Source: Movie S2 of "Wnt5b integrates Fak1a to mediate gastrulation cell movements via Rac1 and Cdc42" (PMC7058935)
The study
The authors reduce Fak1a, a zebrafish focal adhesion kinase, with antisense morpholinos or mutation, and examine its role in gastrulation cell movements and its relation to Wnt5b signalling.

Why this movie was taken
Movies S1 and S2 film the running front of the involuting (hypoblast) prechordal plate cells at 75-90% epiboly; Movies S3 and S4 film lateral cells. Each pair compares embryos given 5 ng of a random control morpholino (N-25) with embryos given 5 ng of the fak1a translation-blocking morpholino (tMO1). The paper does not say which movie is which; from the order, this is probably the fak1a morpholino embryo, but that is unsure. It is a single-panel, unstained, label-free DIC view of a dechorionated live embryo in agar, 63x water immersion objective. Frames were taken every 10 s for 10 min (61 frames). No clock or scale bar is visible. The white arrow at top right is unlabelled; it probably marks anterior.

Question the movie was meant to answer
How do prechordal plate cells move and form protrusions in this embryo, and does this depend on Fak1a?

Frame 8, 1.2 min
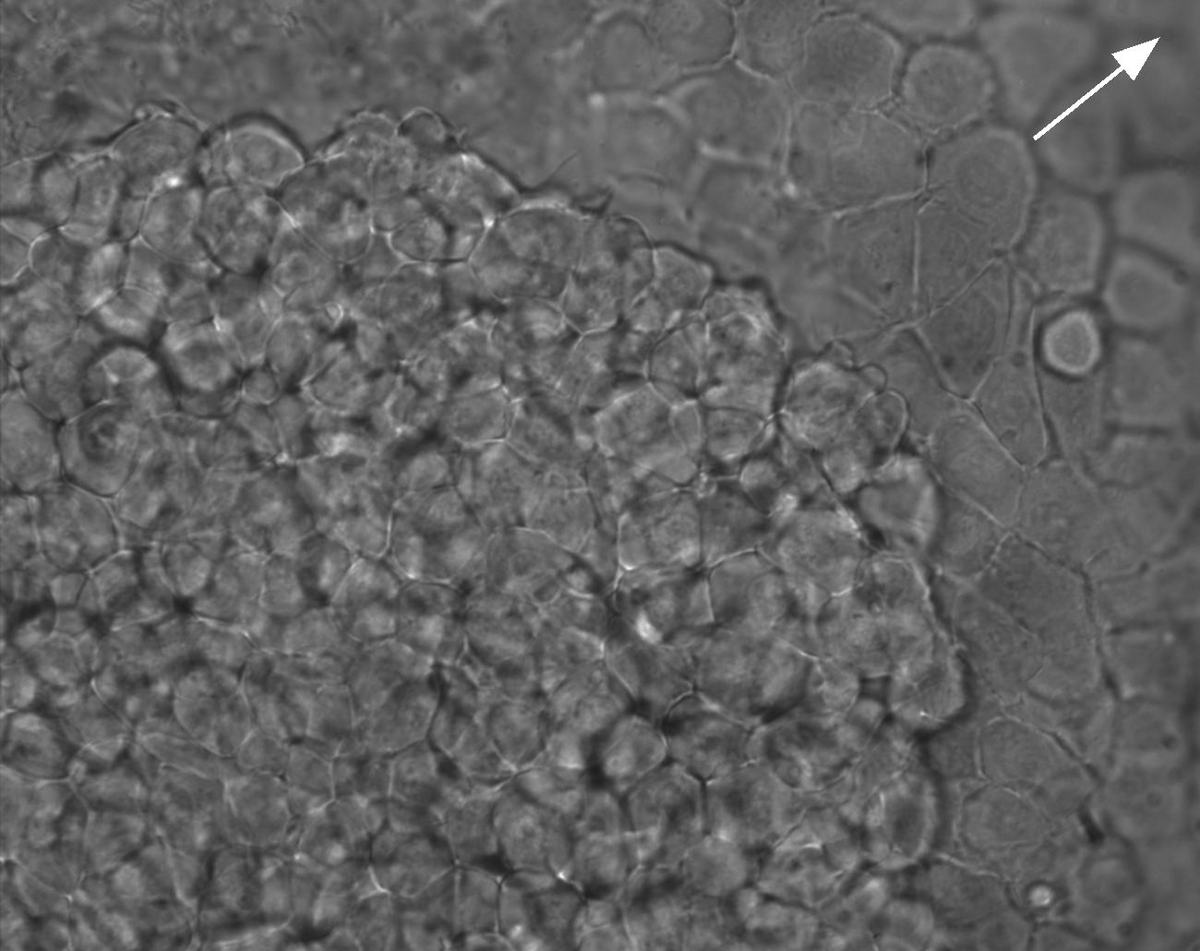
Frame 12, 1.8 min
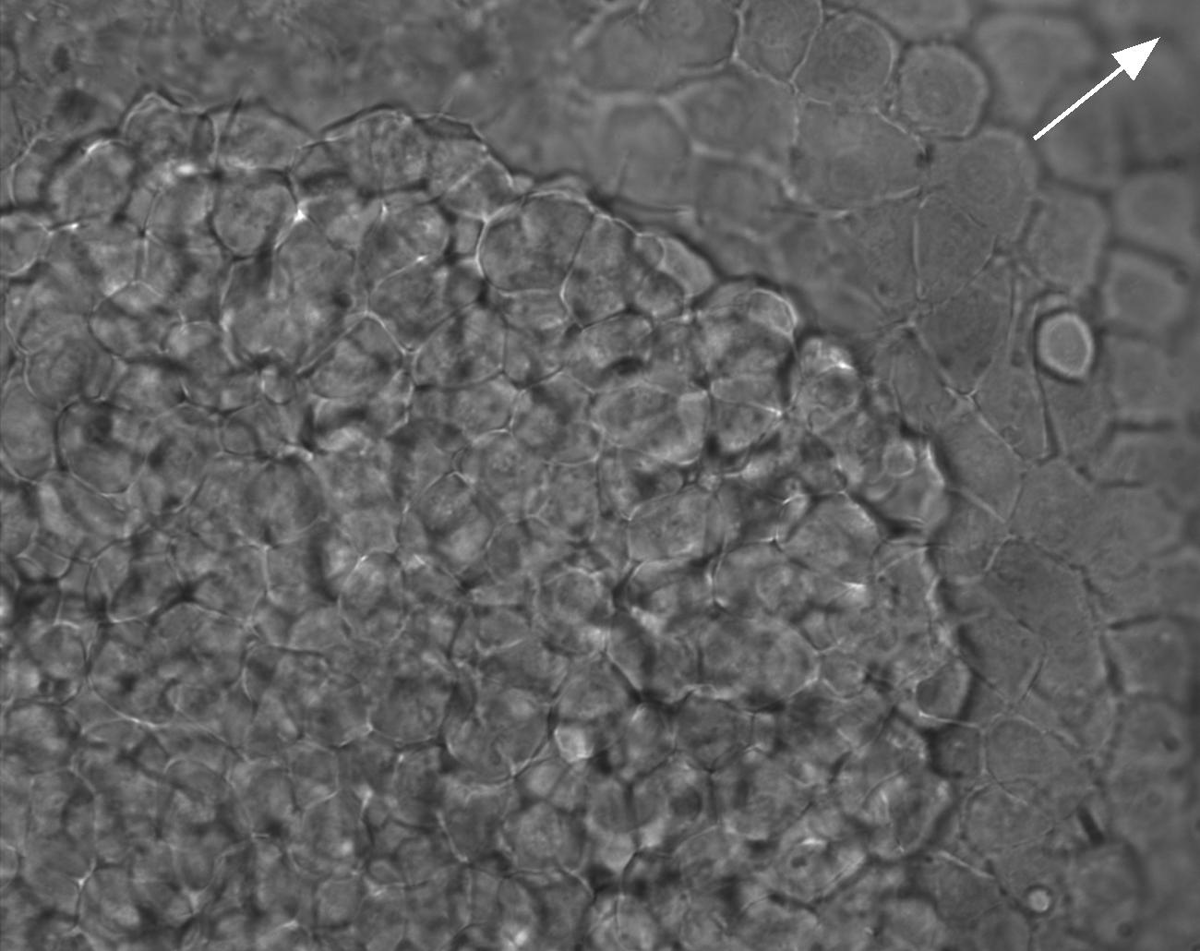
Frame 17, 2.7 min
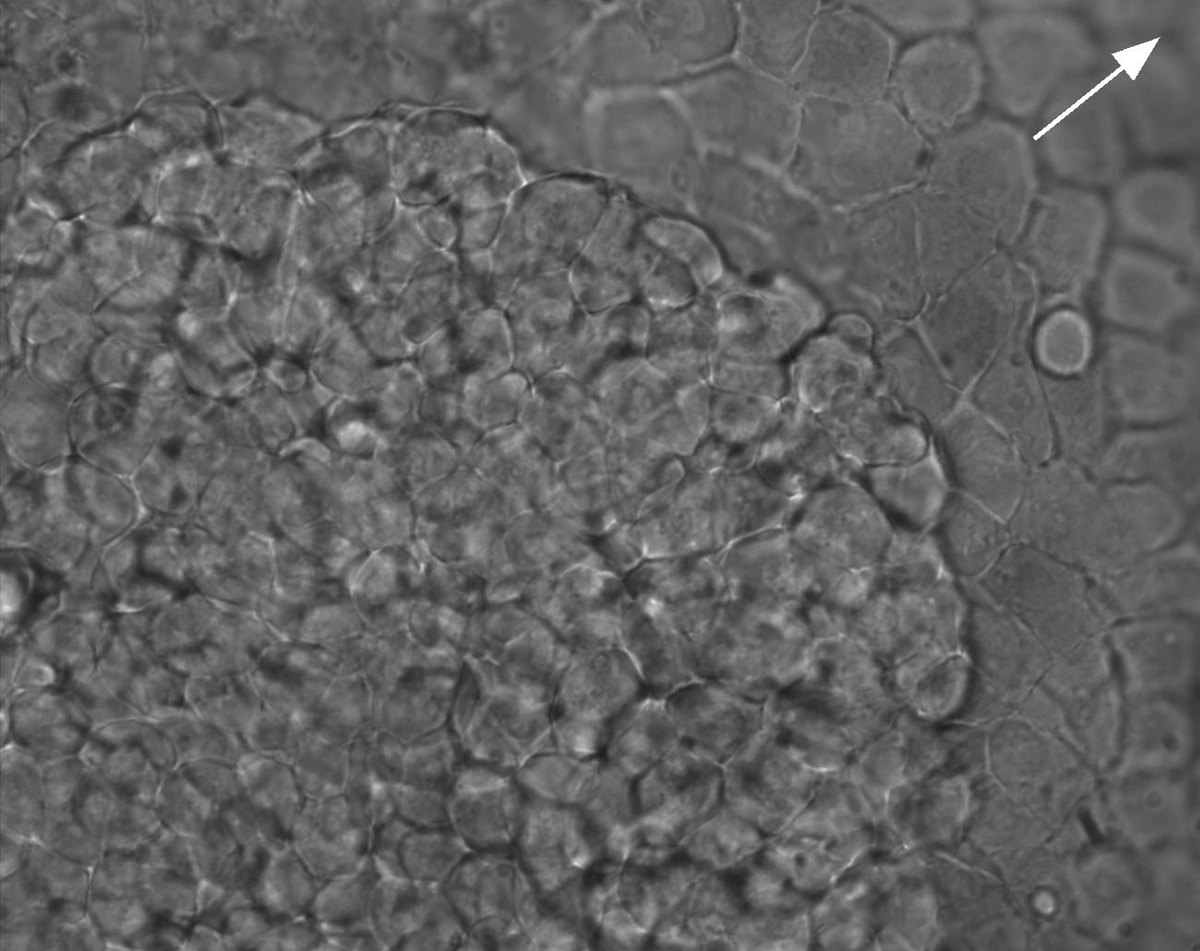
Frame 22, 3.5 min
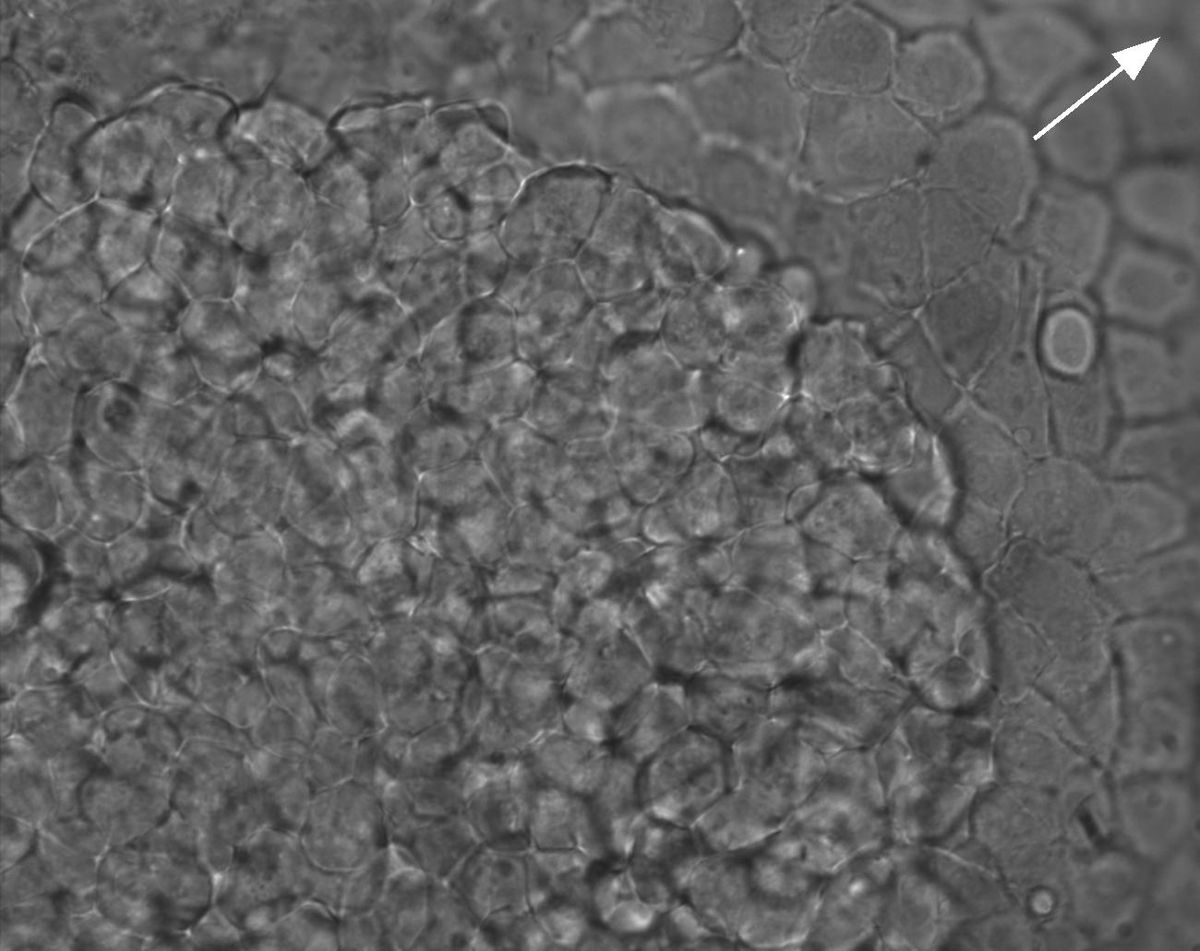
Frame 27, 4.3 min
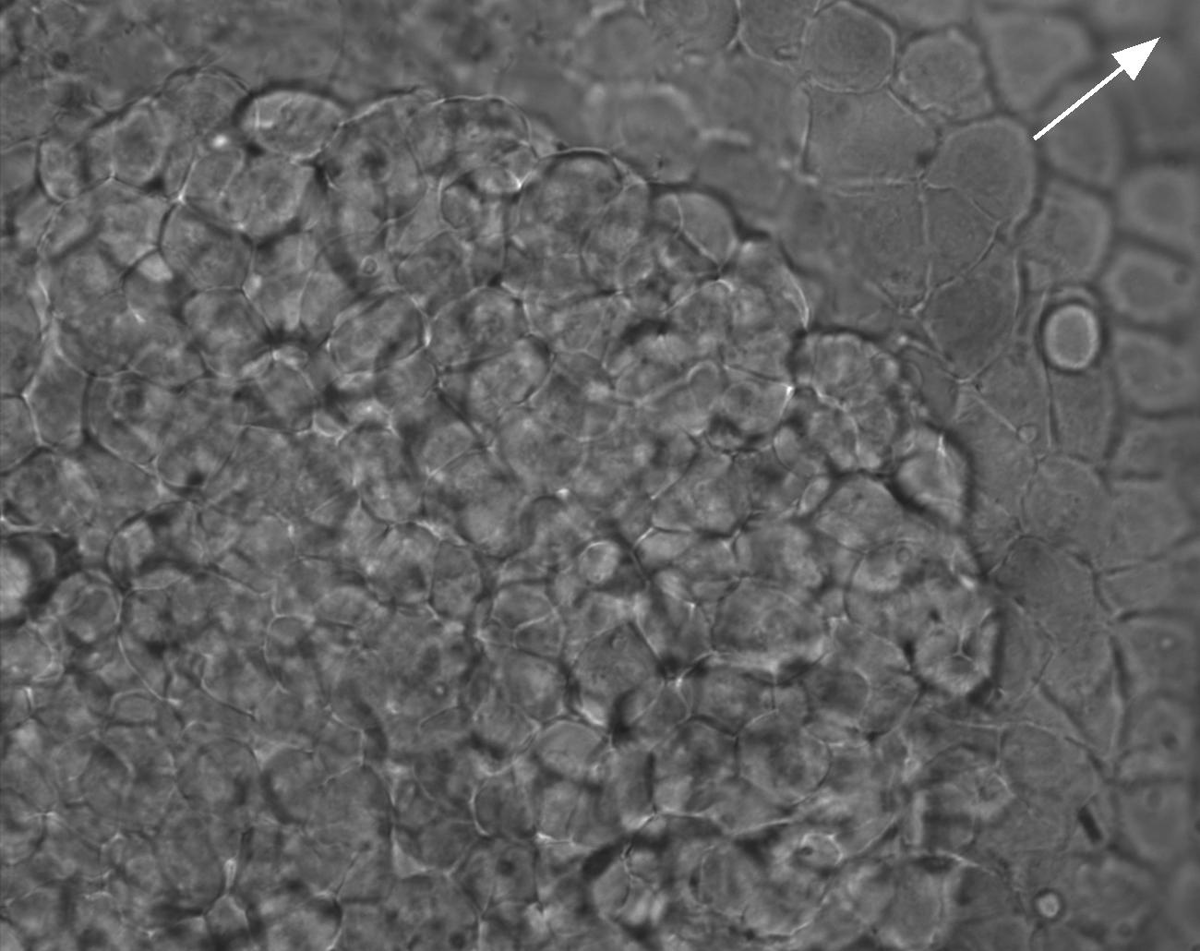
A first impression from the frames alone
One clear triangular protrusion lasts for minutes, collapses, and is followed by a bright rounded lobe at the same site. Seen: a cell-sized, smooth, clear compartment is recognisable from about 0.5-0.8 min. It becomes trapezoid, then narrows steadily into a triangle (about 2.5-6.5 min) and breaks up by about 6.8-7.3 min. A rounded, very bright-edged lobe stands at nearly the same place by about 7.5-7.8 min. Known: blebs usually turn over in tens of seconds, as the neighbouring lobes do here. Inference: this may be a second class of protrusion, held by adhesion or tension, and its collapse may release cortex that rebounds as a bleb. That would make grip loss a trigger for blebbing, which matters for a study of a focal adhesion kinase. The notes describe the pieces but not the sequence or the contrast in lifetime.

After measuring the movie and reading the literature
A long-lived clear patch shrinks and rounds up
At the front of migrating zebrafish head-mesoderm cells, one clear patch (1 of 1 followed) lasts at least seven minutes, shrinks gradually and rounds up, but it does not clearly collapse and rebound as a bleb, and the embryo is most likely the control rather than the one lacking Fak1a.

Missing tests first. Whether this patch is a protrusion, and whether lost grip triggers blebbing, needs a z-stack and membrane, actin or adhesion markers. None exists for this movie, so the proposed mechanism is untested. What follows concerns one patch in one movie.

Prechordal plate cells lead the involuting mesoderm and push out several kinds of protrusion. The first reader saw a clear triangular protrusion that lasted for minutes, collapsed, and was followed by a bright lobe.

The patch is real and lasts at least seven minutes. Its hand-drawn area shows no steady trend to frame 27, apart from a dip at frame 12, then falls to about a third by frame 46. It is smoother than all four granular patches in 15 of 18 frames, but not in the other three. It is rougher than the flat cells beside it in 12 of 18 frames, so it is unlikely to be an empty gap, although early frames look similar to those cells.

The sequence is not as described. Over frames 1-46 a line followed through the patch shows a rim with no gap; beyond that the line is no longer guided by outlines. Curved borders cross the patch from the start, at frames 4-7, 9-13, 22-28 and 34-46; some may be outer-layer borders seen through it. The lower tip then withdraws while clear bands already above it remain, and these merge into one rounded shape at frames 46-47 that lasts about 80 s. That is gradual remodelling. One bulge at frames 43-44 looks like a bleb, but it comes before the tip is gone: 0 of 1 clear sequences. A contrast in lifetime was not measured, and one neighbour keeps clear sectors for about two minutes. A clear, possibly whole, cell passing through focus also remains possible.

By eye, Figure 5a's control panel matches this movie's last frame, while its morphant panel resembles supp9. The movie is therefore probably the control. In supp9 one clear triangle also lasts for minutes with no collapse and lobe; the other four movies opened could not test it.

The paper plots protrusion persistence of about 6 to 9 minutes, though its text calls the same numbers counts. The nearest work I opened, from 2010, already shows these cells making blebs and actin-filled sheets in a balance set by membrane-cortex attachment. Later papers describe alternation between the two and a swap to blebs when the overlying skin is removed. What would be new, a same-site hand-over, was not shown. I score it low.

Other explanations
(1) A whole clear-looking cell, or overlapping cells, moving through the focal plane: 23%. For: cell-sized, crossed by borders, and a cell-like clear triangle persists in supp9 without collapse. Against: rim continuous and in focus; no z-stack to settle it.
(2) Anchored sheet that loses grip and triggers a bleb at the same site (first reader): 6%. For: tip withdraws at frames 40-47, a small bulge at 43-44. Against: bands above predate the withdrawal, the bulge precedes loss of the tip, the final lobe lasts about 80 s, 0 of 1 clear sequence here and 0 of 1 in supp9.
(3) Fluid gap between cells: 8%. For: early brightness 104-109 against 99-103 in flat cells, with similar texture (frames 4-19). Against: bright rim with outer dark halo; texture above the flat cells later.
(4) Processing artefact: about 3%; frame differences are even.

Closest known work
Nearest: PMC2994655 (opened, passages): zebrafish prechordal plate leading-edge cells make blebs, actin-containing sheets and filopodia in vivo; weaker membrane-cortex attachment raises blebs at the expense of the others. Same cells and stage. Left as new: only a same-site sheet-then-bleb hand-over, which was not shown here.
PMC5010735 (opened, passages): mesendoderm cells alternate runs with actin-rich protrusions (5 min) and tumbles with more blebs (3.1 min). Cell-level, not same-site.
PMC7688310 (opened, passages): skin removal over the lateral line primordium replaces lamellipodia by blebs, reversed on healing. Different tissue, experimental.
PMC4339552 and PMC6365057: not opened, abstracts only, prechordal plate protrusions and migration.

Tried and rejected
Texture as proof of cell against gap: too much overlap, mixed result. Two-class lifetimes: not scored, because lobes cannot be assigned to cells in one DIC plane. Outlines are hand-drawn by one observer, with an ambiguous upper border after frame 34; no repeat outlining was done. The kymograph line follows those outlines, so it is not independent of them. Splices or jumps were looked for and not found. The listed S1 was rejected as a matched control. Not converted to microns: Fig 5a's printed 400 um bar is implausible for these cells.

